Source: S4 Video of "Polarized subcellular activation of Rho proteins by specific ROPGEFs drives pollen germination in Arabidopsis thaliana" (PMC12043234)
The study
ROPGEFs (GEFs) activate ROP proteins, small GTPase switches used in polar growth. The authors film fluorescently tagged pollen GEFs in living grains germinating in vitro, and use mutants and altered proteins to test what individual GEFs do in germination.

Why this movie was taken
It is one of a set of films, one per GEF, describing where each protein is in the grain around germination. This one shows GEF12 fused at its N-terminus to the yellow fluorescent protein mCitrine, under a GEF12 promoter fragment (label: Gef12p::mCit-GEF12). Yellow is the mCitrine signal, so brightness reports the amount of tagged GEF12. Single panel, confocal, pollen on solid germination medium with 24-epibrassinolide. One image every 30 s; the printed clock runs from -15.0 to 5.0 min, with 0 defined as the first frame with a visibly emerged pollen tube. Scale bar 10 µm. The plant background is not stated for this movie.

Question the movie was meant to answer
How is GEF12 distributed within the pollen grain before and during germination, and does this distribution change over time?

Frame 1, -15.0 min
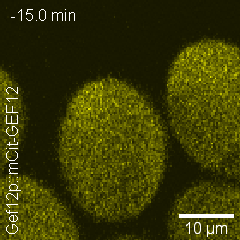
Each oval cell is an Arabidopsis pollen grain: a large vegetative cell enclosing two sperm cells, inside a tough patterned wall. To germinate, the vegetative cell must choose one site on its plasma membrane and push out a tube there. In pollen and other tip-growing cells, ROP GTPases mark such a site. Active, GTP-bound ROP directs actin and exocytosis to one membrane domain, and ROPGEFs switch ROP on by exchanging its GDP for GTP. Where a GEF gathers could therefore help decide where the tube emerges. The movie asks whether GEF12 concentrates at the future site beforehand, arrives with the tube, or stays dispersed.

Fifteen minutes before the first tube is visible, the grains are plump, so probably already hydrated, and none in view has a tube. mCit-GEF12 fills the grain interiors, consistent with a mainly cytosolic pool, and forms no distinct rim or cortical patch. The central grain and its partly visible neighbour are somewhat brighter toward one end. That broad gradient could reflect uneven cytoplasm, organelles excluding the protein, or a tilted optical section, so it is not yet evidence of polarity. The fine speckle is mostly detector noise at this low signal, which could hide a weak membrane-bound fraction.

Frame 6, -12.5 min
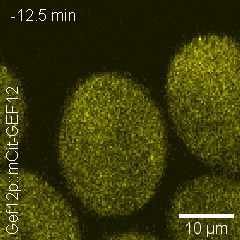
GEF12 stays dispersed through the vegetative cell's cytoplasm, and no membrane domain has begun to collect it by 12.5 min before the first visible tube. mCit-GEF12 still fills the grains without a rim or lasting cortical patch, and no grain has bulged.

Within the central grain, the broad enrichment toward one end softens over these two and a half minutes, leaving the protein more even, while the neighbouring grain keeps its gradient. A region that fades and never sharpens against the membrane fits a soluble pool being redistributed, probably as cytoplasm and organelles move inside the activated grain. A slight change of focal plane could look similar, since the grains also drift together. This weakens the case for the early gradient in the central grain as a stable polarity mark, although it does not rule out a later one. A small bright point near one flank appears only now, so it is not evidence of recruitment.

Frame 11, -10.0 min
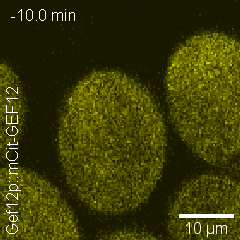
GEF12 remains a dispersed, probably cytosolic pool, and ten minutes before the first visible tube the vegetative cell has not gathered it at any membrane site. mCit-GEF12 still fills each grain without a rim or cortical patch, the central grain's mean signal has slipped only about 7%, and no grain has bulged.

The central grain has regained its excess on the shoulder facing away from its brighter neighbour: that region climbed from about 1.3 to nearly 1.5 times the grain mean by -11.0 min and is about 1.4 times now. The evening-out noted earlier was therefore a fluctuation, as expected of mobile cytoplasm. The excess blends into the interior instead of tightening against the plasma membrane, as a forming polar domain would be expected to do. More probably, that side has more organelle-free cytoplasm, while the slightly dimmer area opposite holds nuclei or vacuoles that exclude the protein, though this single label cannot show them. A small bright point near the shoulder lasted about 30 s, and the earlier flank point also vanished, so neither marks stable recruitment. Whether the shoulder predicts the exit site remains open.

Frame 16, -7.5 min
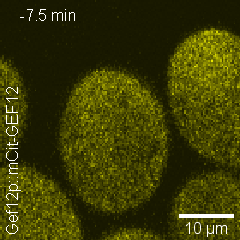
GEF12 stays in the cytoplasm of the vegetative cell, and with 7.5 min left before the first visible tube, no grain has built a membrane domain of it or begun to bulge. In the central grain, the excess has spread across the end of the cell. The shoulder facing the brighter neighbour, which stood near the grain mean at -12.5 min, has held about 1.3 to 1.4 times that mean since -8.5 min, almost matching the other shoulder. Meanwhile the flank below it, on the neighbour's side, dropped to about 0.7. mCit-GEF12 still grades smoothly inward from the edge at both shoulders, with no brighter membrane layer. That fits a mobile, soluble protein filling the space around shifting organelles better than a GEF anchored at one chosen exit site, although polarised cytoplasm gathering at this end would look the same.

The brighter neighbour has kept its gradient since the start, and it is now slightly steeper. Even so, its GEF12-rich region spans a large part of the cell, with no thin cap at the plasma membrane. This probably reflects a persistent difference in accessible cytoplasm, or in how the optical section cuts the grain. A small membrane-bound fraction could still be hidden under the cytosolic signal.

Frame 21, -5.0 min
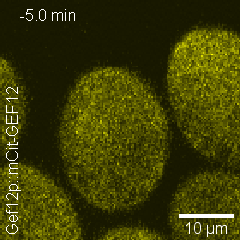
GEF12 is still mobile in the cytoplasm of the vegetative cell, and five minutes before the first visible tube no grain has a clear membrane domain of it or a bulge. In the central grain, the excess is withdrawing from the shoulder facing the brighter neighbour, which fell from about 1.4 to 1.2 times the grain mean, and spreading from the other shoulder down the flank facing away from that neighbour, grading into the interior. An excess that drifts across both shoulders and then along a flank within minutes argues against either shoulder as a fixed exit mark at this stage. Probably the organelle-free cytoplasm has shifted.

In the brighter neighbour, the GEF12-rich region now reaches deeper into the cell while the far end has dimmed, so the contrast between its two ends has grown from about 2.1-fold to 2.5-fold. This could be cytoplasm moving toward one end, or a slight change in the optical section. Its shoulder nearest the central grain has a short, slightly brighter stretch close to the cell edge. That is where early recruitment would show, but the stretch is barely above the speckle and not steady over the last minute, so only persistence would make it convincing.

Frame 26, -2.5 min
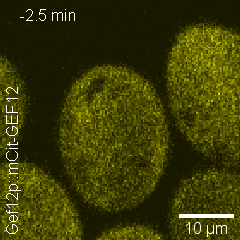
The vegetative cell's interior is reorganising, and GEF12 shows this by being excluded from new compartments; it still forms no convincing polar domain. In the central grain, a dark pocket between 3 and 4 µm long opened just beneath the cortex of the shoulder facing away from the brighter neighbour. It began as a faint slit around -4.0 min and was distinct by -3.0 min, turning a shoulder that had been GEF12-rich into a dim one. It is probably a vacuole enlarging or moving into the optical section, although a nucleus or another organelle could also exclude the protein. Patchy dim areas have also sharpened on the opposite side, leaving a strip of mCit-GEF12 along that flank. The strip looks cortical, but cytosol squeezed between organelles and the plasma membrane would explain it without recruitment.

The diffuse excess remains beside the pocket, grading into the interior. The brighter neighbour shows a similar dim pocket from about -3.0 min, near its flank facing the central grain, so this remodelling is not confined to one cell. Its short edge stretch has not persisted, so it was not stable recruitment. No grain has bulged.

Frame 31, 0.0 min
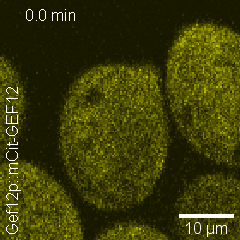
The central grain is germinating: its vegetative cell has begun pushing a tube out of the shoulder facing the brighter neighbour. The shoulder crept outward by roughly 1 µm between -3.0 and -1.0 min while staying rounded, was slightly squared at -0.5 min and is now a blunt bulge. Turgor is probably driving out a locally weakened wall while exocytosis supplies new membrane and wall.

mCit-GEF12 fills the bulge continuously with the grain interior, without a bright cap at its membrane. This shoulder rose from about the grain mean at -3.0 min to about 1.4 times it at -0.5 min, but diffusely, several micrometres deep. The same shoulder had been equally enriched from about -9 to -6 min and then lost it, so the late rise is a return of GEF12-rich cytoplasm, not a first arrival. Weak recruitment could be hidden within it. The strongest early excess, at -15 min, lay on the other shoulder and did not mark the site.

The dark pocket remains away from the bulge, near the other shoulder. At -2.0 min a plume of GEF12 briefly filled the medium between the central grain, the bright neighbour and the dim grain beside them, and was almost gone 30 s later. One of those cells probably leaked; the dim grain lost about 30% of its signal over that minute but later recovered, so the source is uncertain.

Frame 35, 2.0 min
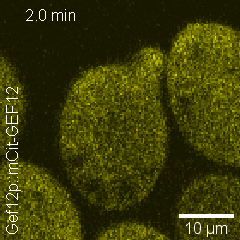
The vegetative cell has turned its bulge into a short tube, and its tip now holds more GEF12 than most of the grain. The tip advanced about 3 µm in 2 min, with growth at every time point, and now forms a rounded dome roughly 5 µm wide.

mCit-GEF12 rises through the dome as it extends, from about 1.3 to 1.7 times the grain mean. By 2.0 min it is strongest in a patch about 2 µm across, just behind the apex on the side facing the neighbour. The patch has depth and no sharp membrane edge, and the opposite shoulder, well away from the tube, has risen almost as much, to about 1.6 times the mean. GEF12-rich cytoplasm has therefore gathered across the whole germinating end, probably organelle-poor and rich in secretory vesicles at the tip. Weak GEF12 recruitment is also possible, and the patch's persistence will help test this.

The dark pocket by the opposite shoulder faded by 1.0 min, while the grain's far end dimmed steadily from about 0.7 to 0.5 of the mean. Cytoplasm is probably shifting toward the tube as vacuoles occupy the rear. In other Arabidopsis pollen, a vacuole forms in the grain opposite the germination site as the tube grows (PMC4404733). Organelles moving through the optical section could contribute.

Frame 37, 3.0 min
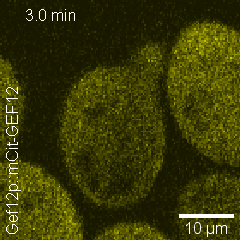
The central grain has probably ruptured and leaked: its vegetative cell abruptly loses cytosolic GEF12, most likely because the young tube's wall or membrane failed under turgor. The tip still advanced by just under 1 µm to 2.5 min, then stopped. Between 2.5 and 3.0 min mCit-GEF12 fell by about 30% across the grain and 40% in the dome. At the same time faint signal appeared throughout the surrounding medium, even tens of micrometres away, as expected of a soluble protein released and diffusing. The nearby grains stayed bright, so bleaching or a general focus shift is unlikely, and a local tilt would not put GEF12 in the medium. No breach is visible, and the grain keeps its outline and most of its signal, so the loss is partial. Arabidopsis pollen is known to burst after pushing out only a short protuberance (PMC4404733).

The tip patch at 2.0 min had already spread through the dome by 2.5 min and is now mostly gone, which favours mobile cytoplasm over stable recruitment. A thin band of GEF12 remains along the rear edge around darker, probably organelle-filled areas. It could be residual cortical cytoplasm or a weak membrane-bound fraction unmasked by cytosol loss. From here the distribution reflects a failing cell, not normal tube growth.

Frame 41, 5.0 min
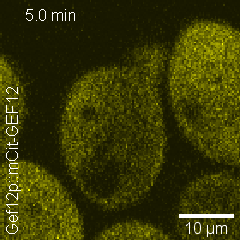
The central grain's vegetative cell has stalled after its leak but kept an organised interior. Its tube gains no clear length, and GEF12 fades in the dome, leaving a blurred tip little brighter than the grain body and without an apical cap. The body dims only slightly more and keeps its outline, while the GEF12 that had spread through the medium largely disperses. A brief, limited release that then slowed or resealed fits this better than a complete burst. A slight tilt could add to the tip's blur.

From 4.0 min a pocket about 4 to 5 µm across excludes mCit-GEF12 at the grain's rear and persists, probably a vacuole. The thin GEF12 band around it is therefore most simply cytoplasm squeezed against the cortex. The bright neighbour, which shows no tube, still holds the dark pocket near its flank that has been present since about -3.0 min, so such compartments are not unique to the failing cell.

Across this movie, GEF12 stays mainly cytosolic. Its tip enrichment came after emergence and was brief and diffuse; a weak membrane-bound fraction remains possible.

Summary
To germinate, a pollen grain's vegetative cell must commit one membrane site to outgrowth. In tip-growing cells, active ROP directs actin and exocytosis to such a site, and ROPGEFs activate ROP. Here mCit-GEF12 behaved as a mainly cytosolic protein. From -15.0 to -5.0 min it filled the grains, with only broad, shifting gradients and no lasting cortical patch: in the central grain an excess on one shoulder spread to the other from about -9 to -6 min, then withdrew. From about -4.0 min the interior reorganised, and a pocket excluding GEF12, probably a vacuole, was distinct beneath one shoulder by -3.0 min. The other shoulder brightened again, diffusely, crept outward by about 1 µm and became a bulge at 0.0 min. The tube grew about 3 µm by 2.0 min, probably through turgor and exocytosis, while GEF12 rose in its dome and across the germinating end and fell at the rear. Between 2.5 and 3.0 min growth stopped, the grain lost about 30% of its signal, and faint GEF12 appeared throughout the medium: probably a limited rupture. By 5.0 min the tube remained stalled and a large rear pocket excluded GEF12.

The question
Partly answered. In the one grain seen germinating, GEF12 is mainly cytosolic before and during germination, without a distinct plasma-membrane domain at the future exit site (-15.0, -10.0 and -2.5 min). In the companion film of tagged GEF11, a bright membrane patch is visible at the exit site before emergence, so such a domain can be seen with this type of imaging. GEF12's distribution does change, but diffusely: the exit shoulder reaches about 1.4 times the grain mean from about -9 to -6 min and again just before emergence, and the dome about 1.7 times at 2.0 to 2.5 min, when the opposite shoulder is similarly enriched. Organelle-poor cytoplasm moving toward the germinating end could explain these gains. Low signal and a single optical section could hide weak or out-of-plane recruitment, and the movie has no membrane or free-cytosol reference. Frames from 3.0 to 5.0 min show a leaking, stalled cell, so they say little about normal tube growth.

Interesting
1. The early GEF12 excess wandered: strongest opposite the eventual exit at -15.0 min, it covered both shoulders from about -9 to -6 min, then left the exit shoulder before returning. Cytosolic GEF12 abundance may therefore not fix the site. Confidence is low, from one grain. Testing: map gradients against exit positions in many grains, using ratio imaging with free mCherry and z-stacks.

2. GEF12-excluding pockets appeared minutes before emergence, and a roughly 4 to 5 µm pocket occupied the rear afterwards. Vacuole remodelling could help push cytoplasm into the tube. I am confident of the exclusion, but less so of its identity or role, since a neighbour without a visible tube also had a pocket from about -3.0 min. Testing: co-image tonoplast and nuclear markers, then perturb vacuole fusion.

3. Tube arrest coincided with abrupt signal loss and GEF12 in the medium, which then dispersed, while the nearby grains stayed bright. A rupture that partly resealed is likely; whether it resealed is a guess. A separate, local plume between other grains at -2.0 min suggests that leakage was not unique to this cell. Testing: add propidium iodide, image in z and vary medium osmolarity, comparing untagged pollen to check whether the tagged protein contributes.

